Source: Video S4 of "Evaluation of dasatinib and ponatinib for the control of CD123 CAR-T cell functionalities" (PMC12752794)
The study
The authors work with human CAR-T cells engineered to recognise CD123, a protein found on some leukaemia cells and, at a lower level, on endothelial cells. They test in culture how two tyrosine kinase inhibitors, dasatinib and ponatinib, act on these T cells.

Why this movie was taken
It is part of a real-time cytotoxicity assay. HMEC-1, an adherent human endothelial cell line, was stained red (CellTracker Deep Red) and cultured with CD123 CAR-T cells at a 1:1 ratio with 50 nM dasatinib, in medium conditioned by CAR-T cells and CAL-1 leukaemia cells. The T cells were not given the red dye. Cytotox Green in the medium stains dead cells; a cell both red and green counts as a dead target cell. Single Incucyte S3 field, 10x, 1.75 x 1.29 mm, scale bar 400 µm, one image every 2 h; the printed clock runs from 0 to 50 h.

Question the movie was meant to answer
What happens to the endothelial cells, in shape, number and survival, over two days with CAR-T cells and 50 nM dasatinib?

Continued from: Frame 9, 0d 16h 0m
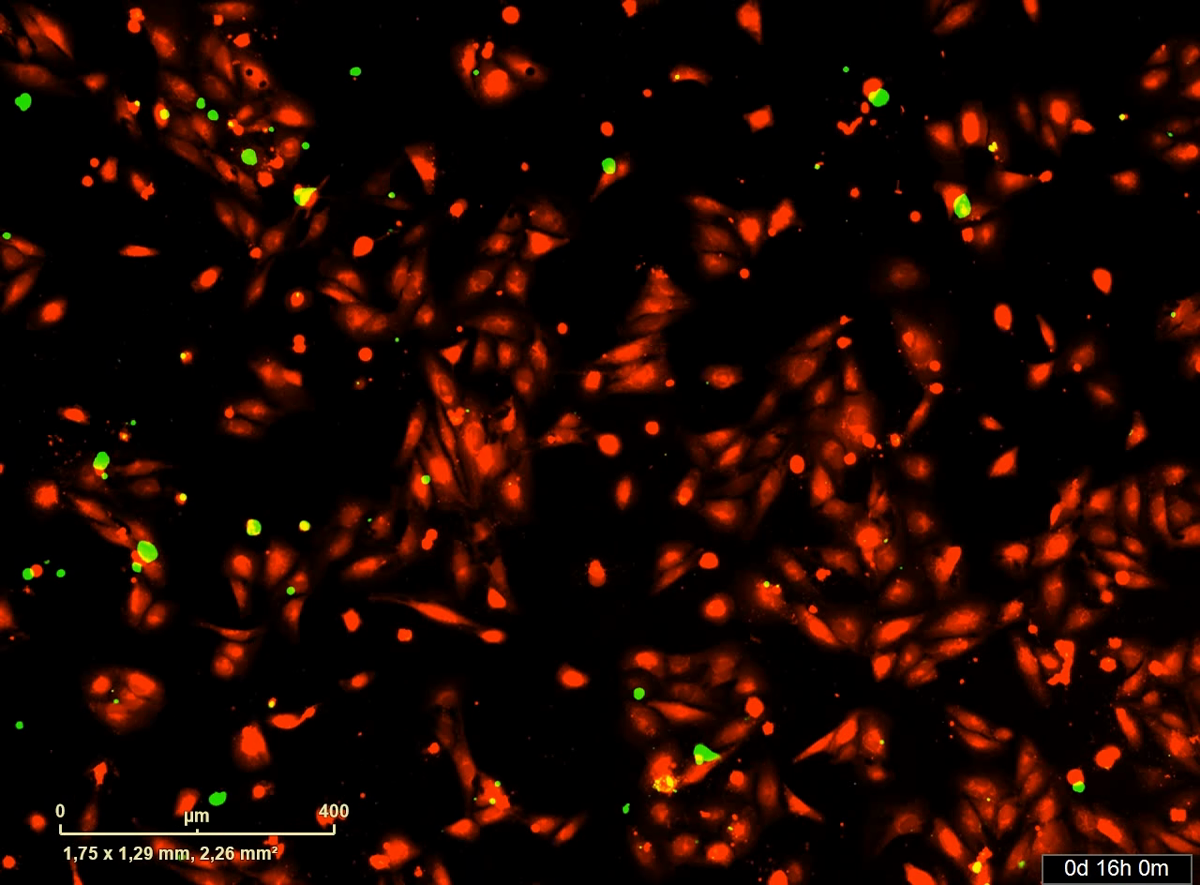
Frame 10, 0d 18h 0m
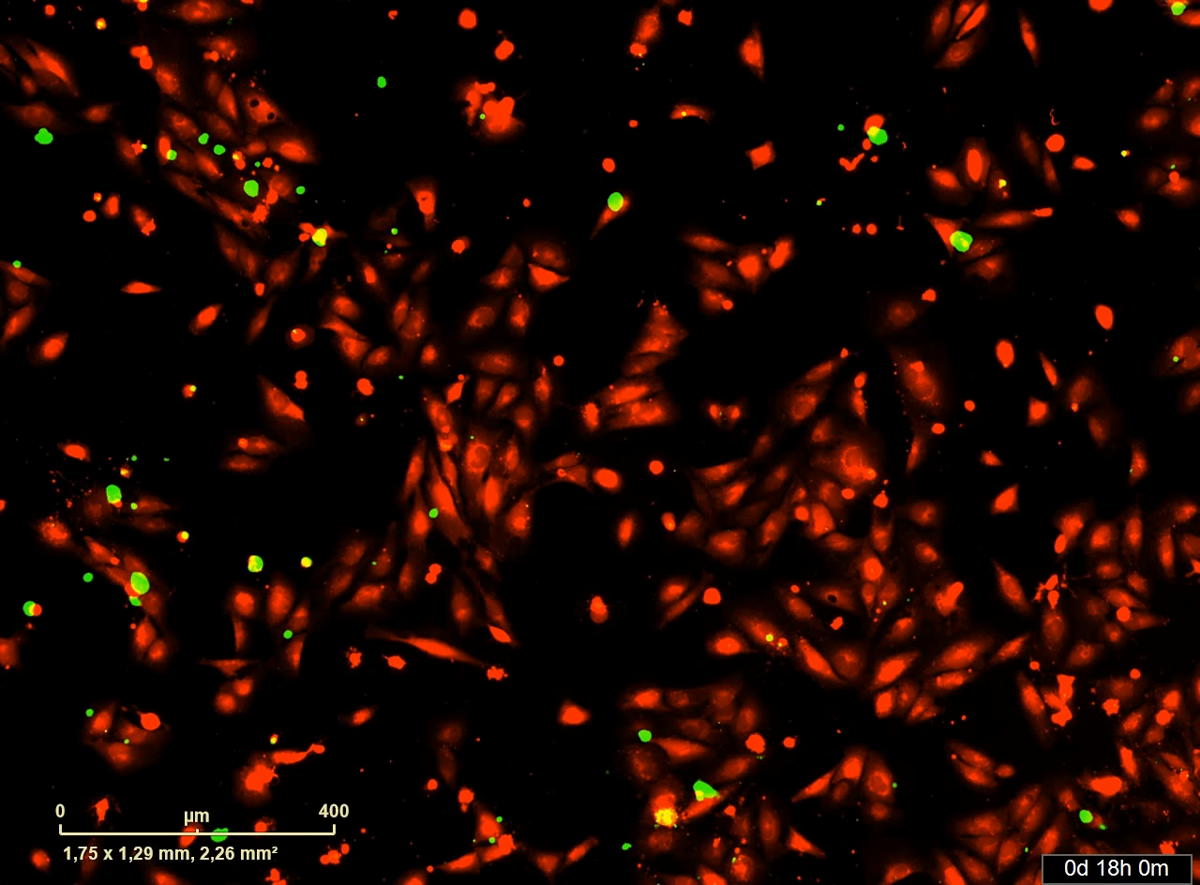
Contraction keeps reaching healthy-looking endothelial cells while their membranes mostly stay closed. In the right-hand cluster, a broad attached cell has collapsed within 2 h into a jagged chain of bodies trailing fine threads, probably retraction fibres still anchored to the matrix. The isolated group near the top has drawn into a lobed mass, and several compact cells in the lower centre and the lower cluster have become ragged. Cytotox stays largely absent from these bodies, which fits blebbing or early apoptosis better than immediate lysis.

Other cells still spread: one in the central cluster has elongated while carrying the same Cytotox spot, so that spot was probably adherent debris rather than its own death. An isolated cell has become two small joined lobes, either late division or blebbing.

The rounded cell abutted by Cytotox at 16 h has vanished, but the Cytotox-only body beside it is not its remnant: that body had been among these cells since 6 h and was already enlarging before the rounded cell appeared. Detachment, or a move out of view of the contact, therefore explains the loss better than lysis, and this is at most a weak candidate for a kill.

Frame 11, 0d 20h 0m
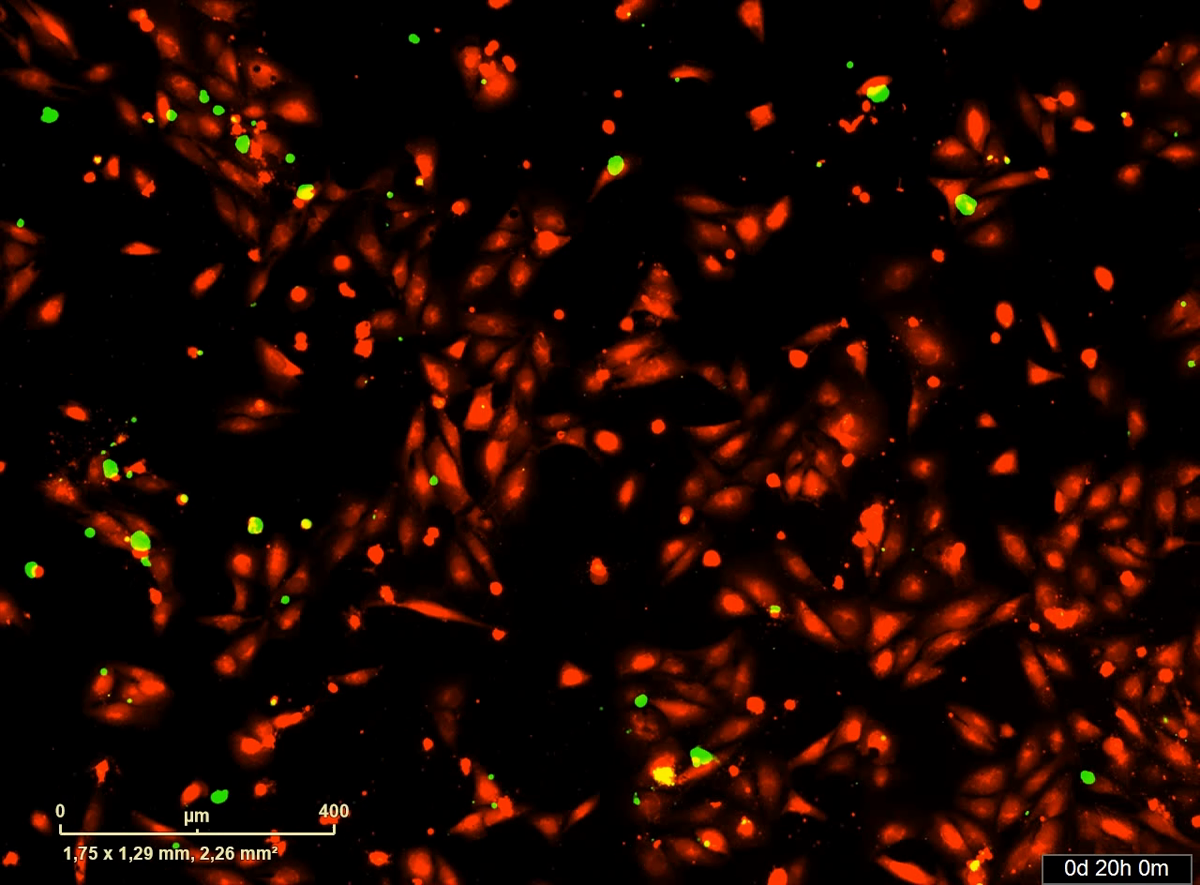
The endothelium is contracting, respreading and dividing at once, so shape loss still does not equal death. In the right-hand central cluster, a compact cell and probably its neighbours, including one with a vacuole-like dark spot, have pulled together into a bright lobed mass, opening a gap. The mass excludes Cytotox, which again fits actomyosin contraction or early apoptosis better than lysis. The wedge-shaped cell above the central gap has also narrowed and turned granular.

The jagged chain I called a collapse at 18 h is now largely replaced by smoother, flatter cells, which suggests reversible contraction. A new bright, granular clump has appeared one or two cell widths away in the same cluster, however, so the chain may instead have detached and lodged there, or a second cell has collapsed. The lower-left group has respread into a cohesive island, a clearer recovery. The two joined lobes from 18 h have separated and flattened into two cells, supporting division over blebbing.

One cell in the lower cluster now has a deep notch and a Cytotox spot that was beside it earlier. An undyed T cell might fill the notch, but this is a guess. Clear target deaths barely increase.

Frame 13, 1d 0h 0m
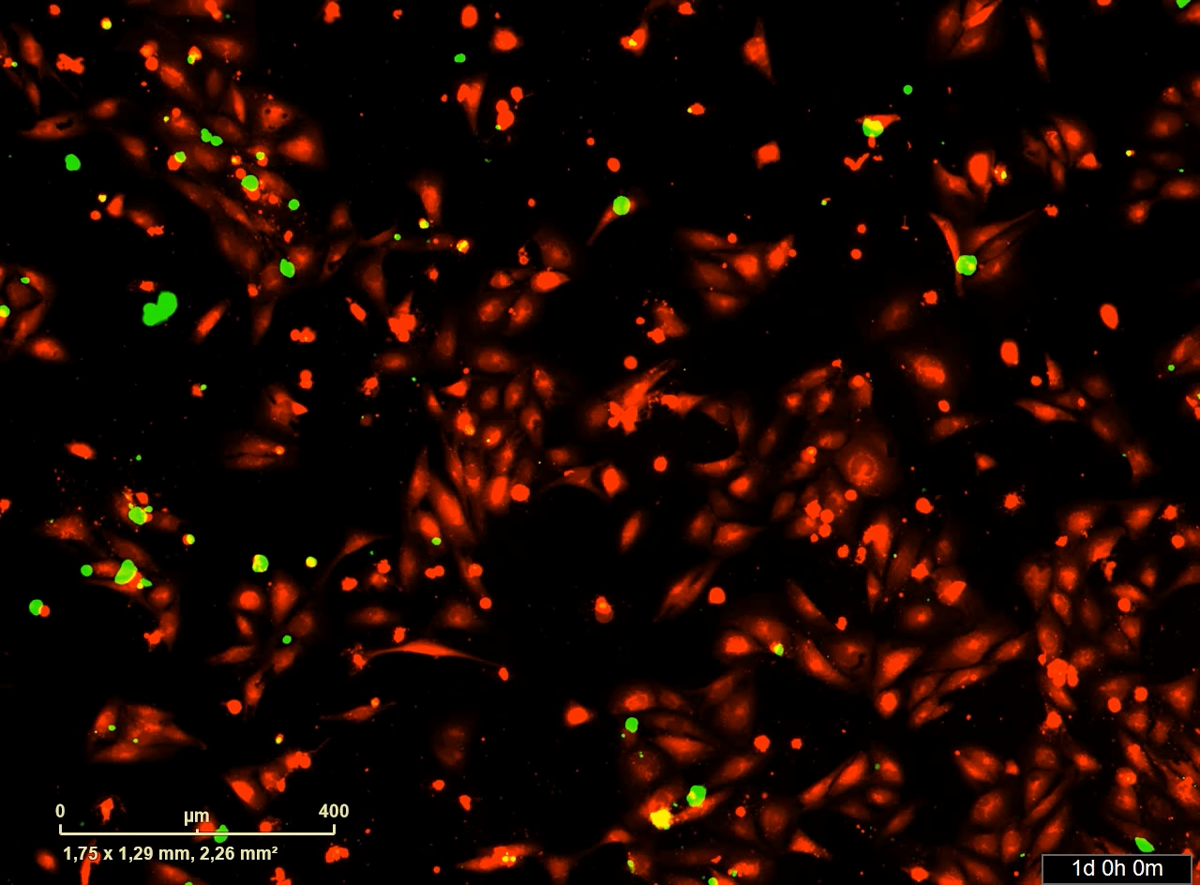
The endothelium now fails in neighbouring groups as well as cell by cell. In the right-hand central cluster, the bright lobed mass from 20 h has partly broken into separate round bodies, so it was probably several detaching cells rather than one fused body. Beside it, a knot of abutting cells has rounded into a tight group by 24 h. The bundle above the central gap had only tightened at 22 h, then became a ragged, blebbing mass; an angular cell nearby turned spiky just as late. All largely exclude Cytotox, fitting contraction or early apoptosis. Grouped failure could reflect pulling neighbours, cytokines or unseen T cells.

The notched cell shrank to a small lobed body carrying Cytotox by 22 h and is gone by 24 h; the Cytotox spot still there had travelled with its group for many hours, so this is a candidate death, or detachment. A large Cytotox-only clump appeared at the margin and moved over bare substrate, probably a loose dead T-cell aggregate. Many flat cells persist, so frank target lysis remains limited.

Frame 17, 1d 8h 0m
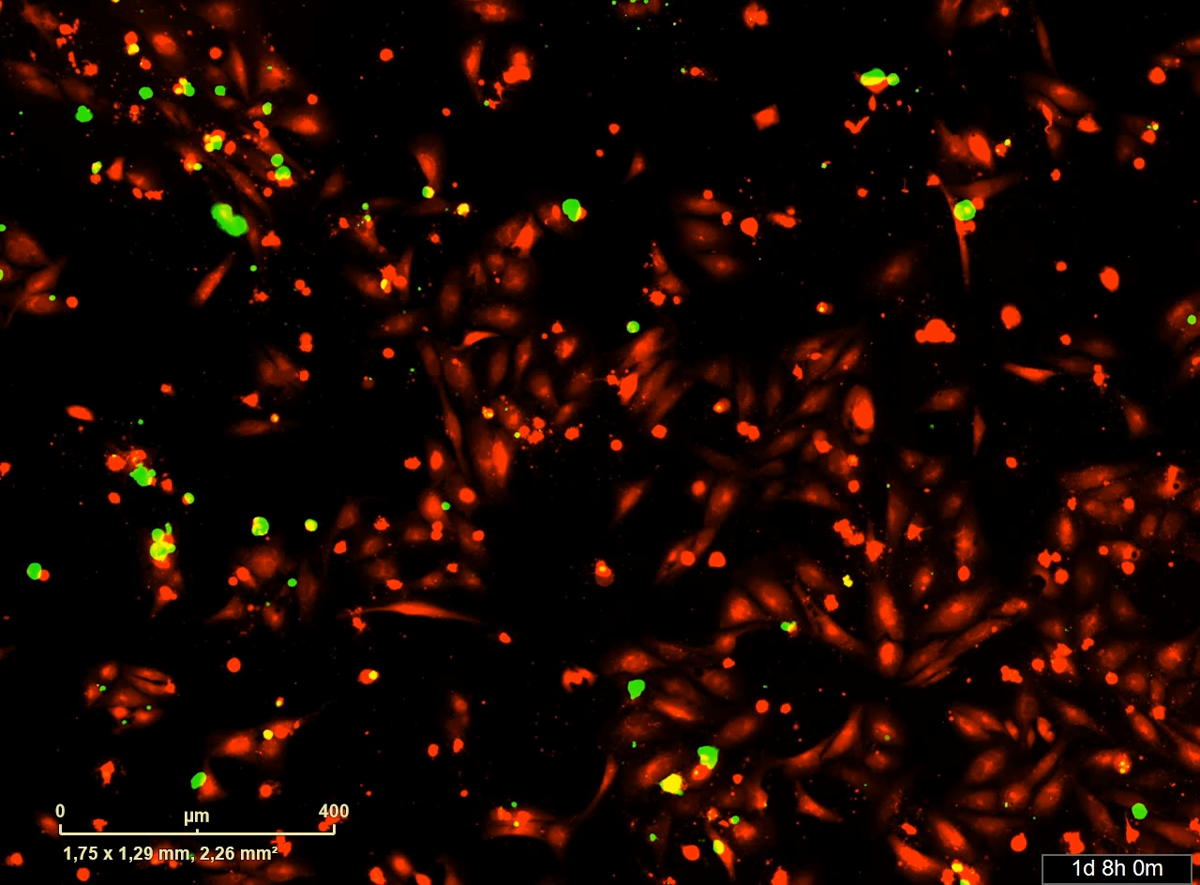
The endothelium is still repairing and failing side by side, but a delayed step from contraction to membrane rupture is now visible. In the right-hand central cluster, a small body, already compact and Cytotox-negative at 24 h, becomes double-positive by 28 h and brightens. Above the central gap, a cell already rounded at 24 h admits Cytotox by 26 h, then doubles in area to 32 h as its CellTracker fades. Both fit apoptosis followed by secondary necrosis better than immediate perforin lysis, and the second suggests that some Cytotox-only bodies are dead endothelial cells rather than T cells. Cells in the left-hand cluster also shrink beneath older Cytotox bodies, candidate targets of CAR-T attack.

The upper-left cluster begins to give way: its broad-cell cover falls by about a quarter from 24 h while double-positive bodies gather there. The large Cytotox-only clump lodges beside it.

Contraction runs at different speeds: a spread cell near the upper right collapses between 26 and 28 h, while the broad cell with a perinuclear ring stays flat to 30 h and is a compact oval by 32 h. Both largely exclude Cytotox.

The ragged bundle above the central gap has largely given way to elongated attached cells, although one lobed body stays tethered to them by threads, so its blebbing was partly reversible or came from overlying dying cells. Spreading cells have also narrowed the gap.

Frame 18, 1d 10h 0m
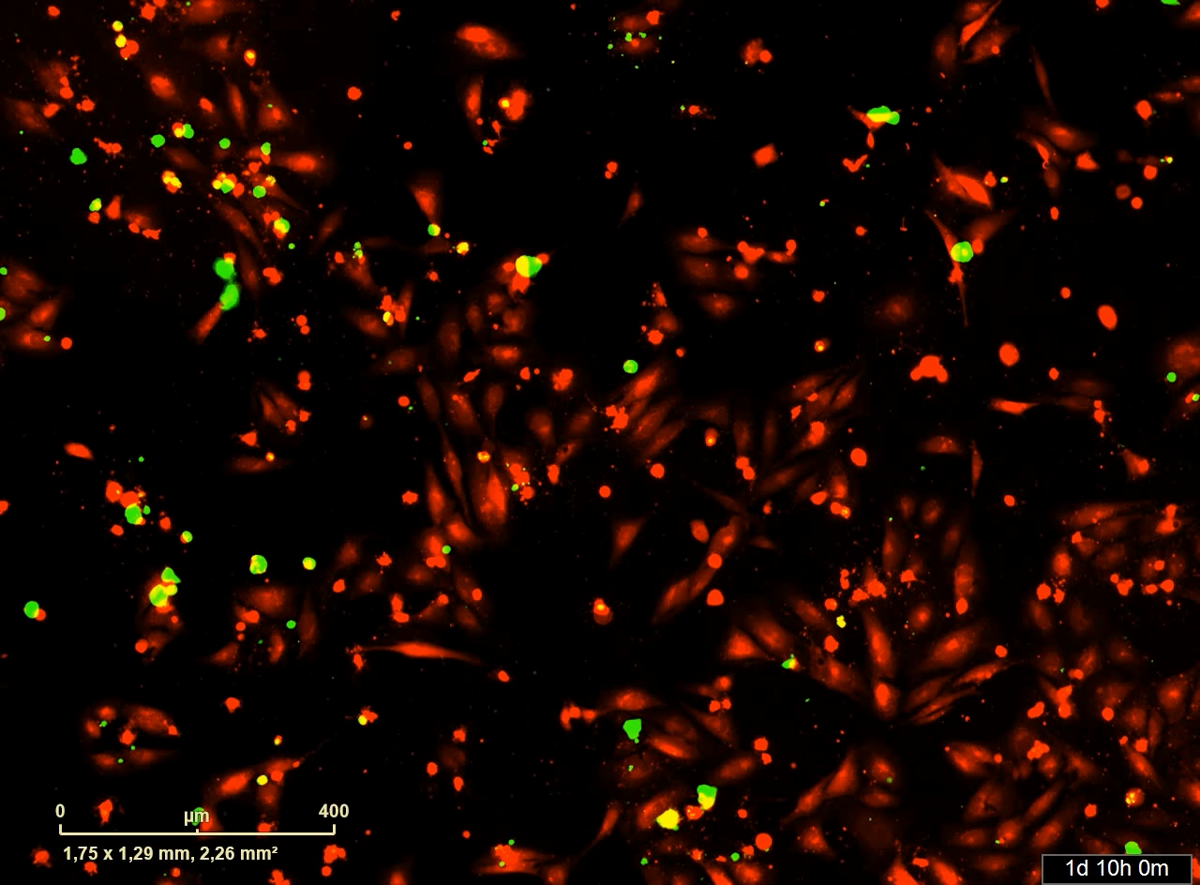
The endothelium is still losing contacts by contraction, with little new membrane rupture. The broad cell with the perinuclear ring, still flat at 30 h and an oval at 32 h, now rounds into a much smaller body, from roughly 2,300 to 600 µm² within 2 h, and still excludes Cytotox. Two abrupt steps after many hours of stable spreading suggest that its adhesions gave way in succession, perhaps during early apoptosis. Along the upper edge of the lower cluster, a thin cell bridging toward its neighbours has apparently withdrawn, leaving a stub and small rounded Cytotox-negative bodies, so the bare gaps now join. Ragged bodies in the right-hand cluster have fragmented further.

Elsewhere adhesion persists: the slender cells in the central gap remain aligned, and a bright compact cell near the upper right has elongated again.

A Cytotox body has moved onto a spread cell in the upper central cluster, so the new double signal there may be overlap, not death. The large Cytotox-only clump has loosened into two lobes, which supports a loose aggregate, and now touches a spindle cell. Unambiguous kills remain few.

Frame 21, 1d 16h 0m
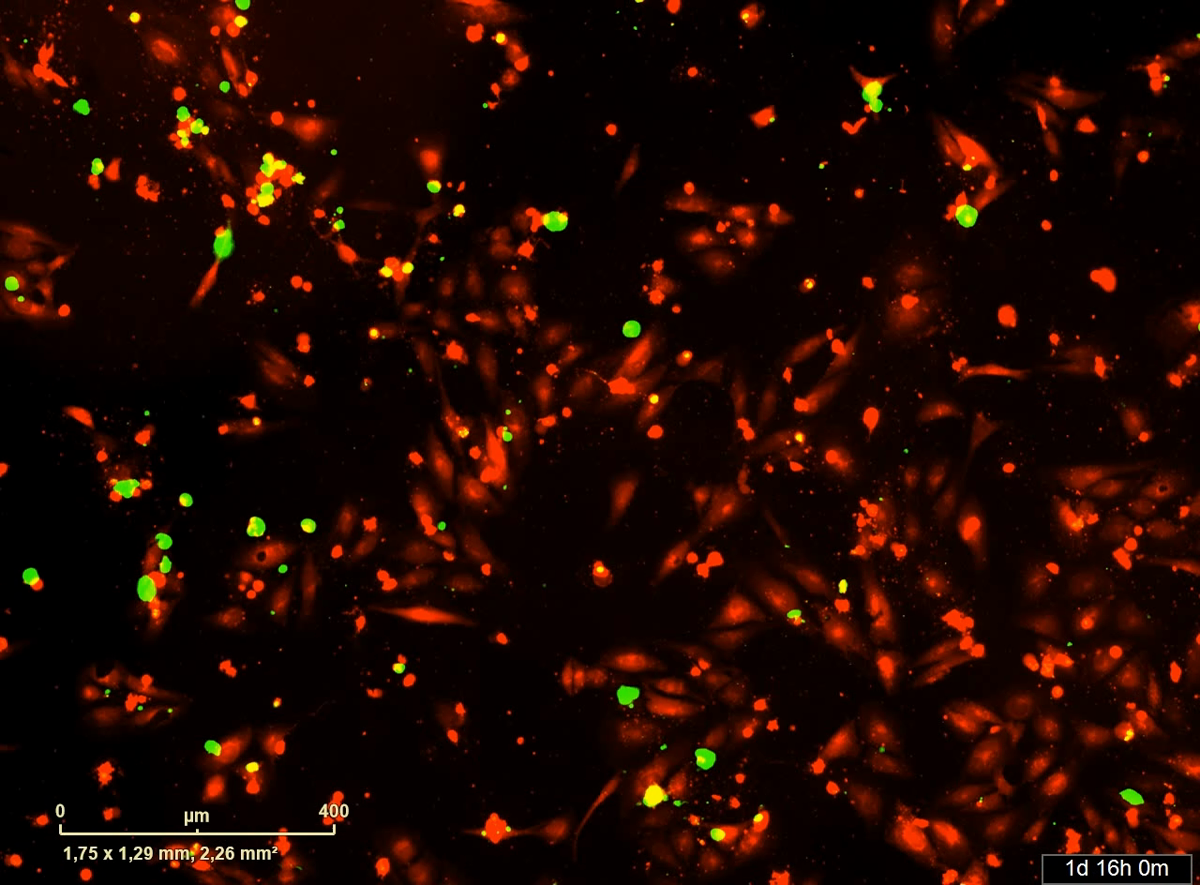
Endothelial contraction still outruns membrane rupture over most of the field, but the upper-left cluster is a clear exception. Its flat cells thin out while scattered bodies draw together, by about 38 h, into a tight clump carrying both CellTracker and Cytotox. These are probably dying targets gathered by shrinking neighbours or by undyed T cells, though dead T cells stuck to remnants would look similar.

In the right-hand fan-shaped cluster, a broad cell collapses within 2 h into a lobed body that still excludes Cytotox 4 h later, while the slender cells beside it stay attached. A nearby elongated cell narrows more slowly into a bright drop with a tail. Adhesion machinery still works elsewhere: a thin spindle cell spreads into a triangle by 38 h.

The Cytotox body over the upper central cell has separated from its CellTracker signal, supporting overlap rather than death. The large Cytotox-only aggregate has rejoined into one body, and the spindle cell it touches remains attached and Cytotox-negative, so contact alone has not killed it.

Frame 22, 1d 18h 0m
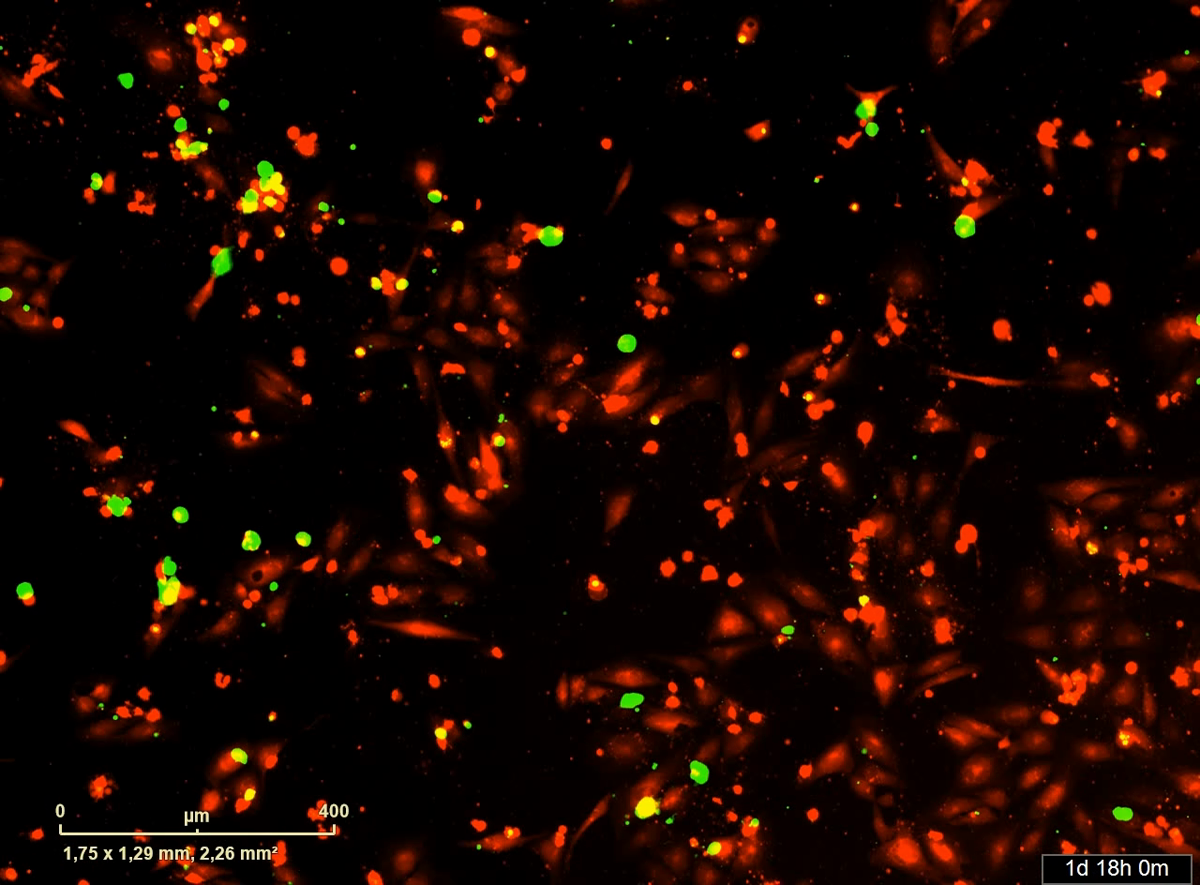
Contraction now takes cells that had held on longest, and it remains faster than membrane rupture. On the far side of the central gap, elongated cells have given way to separate round bodies and a ragged clump. In the right-hand cluster, a broad cell with a tail has become two round bodies on a thin thread, probably a retraction fibre. A nearby elongated cell has been replaced by a lobed mass, by its own collapse or by loose bodies gathering on it. All these largely exclude Cytotox, consistent with early apoptosis or lost adhesion.

Delayed rupture gains some support: in the cluster nearest the right edge, a contracted cell that had turned ragged with Cytotox at one end by 40 h has shed a double-positive fragment, and flat cells still occupy its place. The lobed body from the fan-shaped cluster's collapse, by contrast, still excludes Cytotox. Near the upper right, a broad cell bordering a Cytotox-only body crumples within 2 h; contact with unseen T cells could explain this but is unproven.

Survivors persist: the triangular cell stays spread, and the spindle touching the large aggregate remains attached and Cytotox-negative.

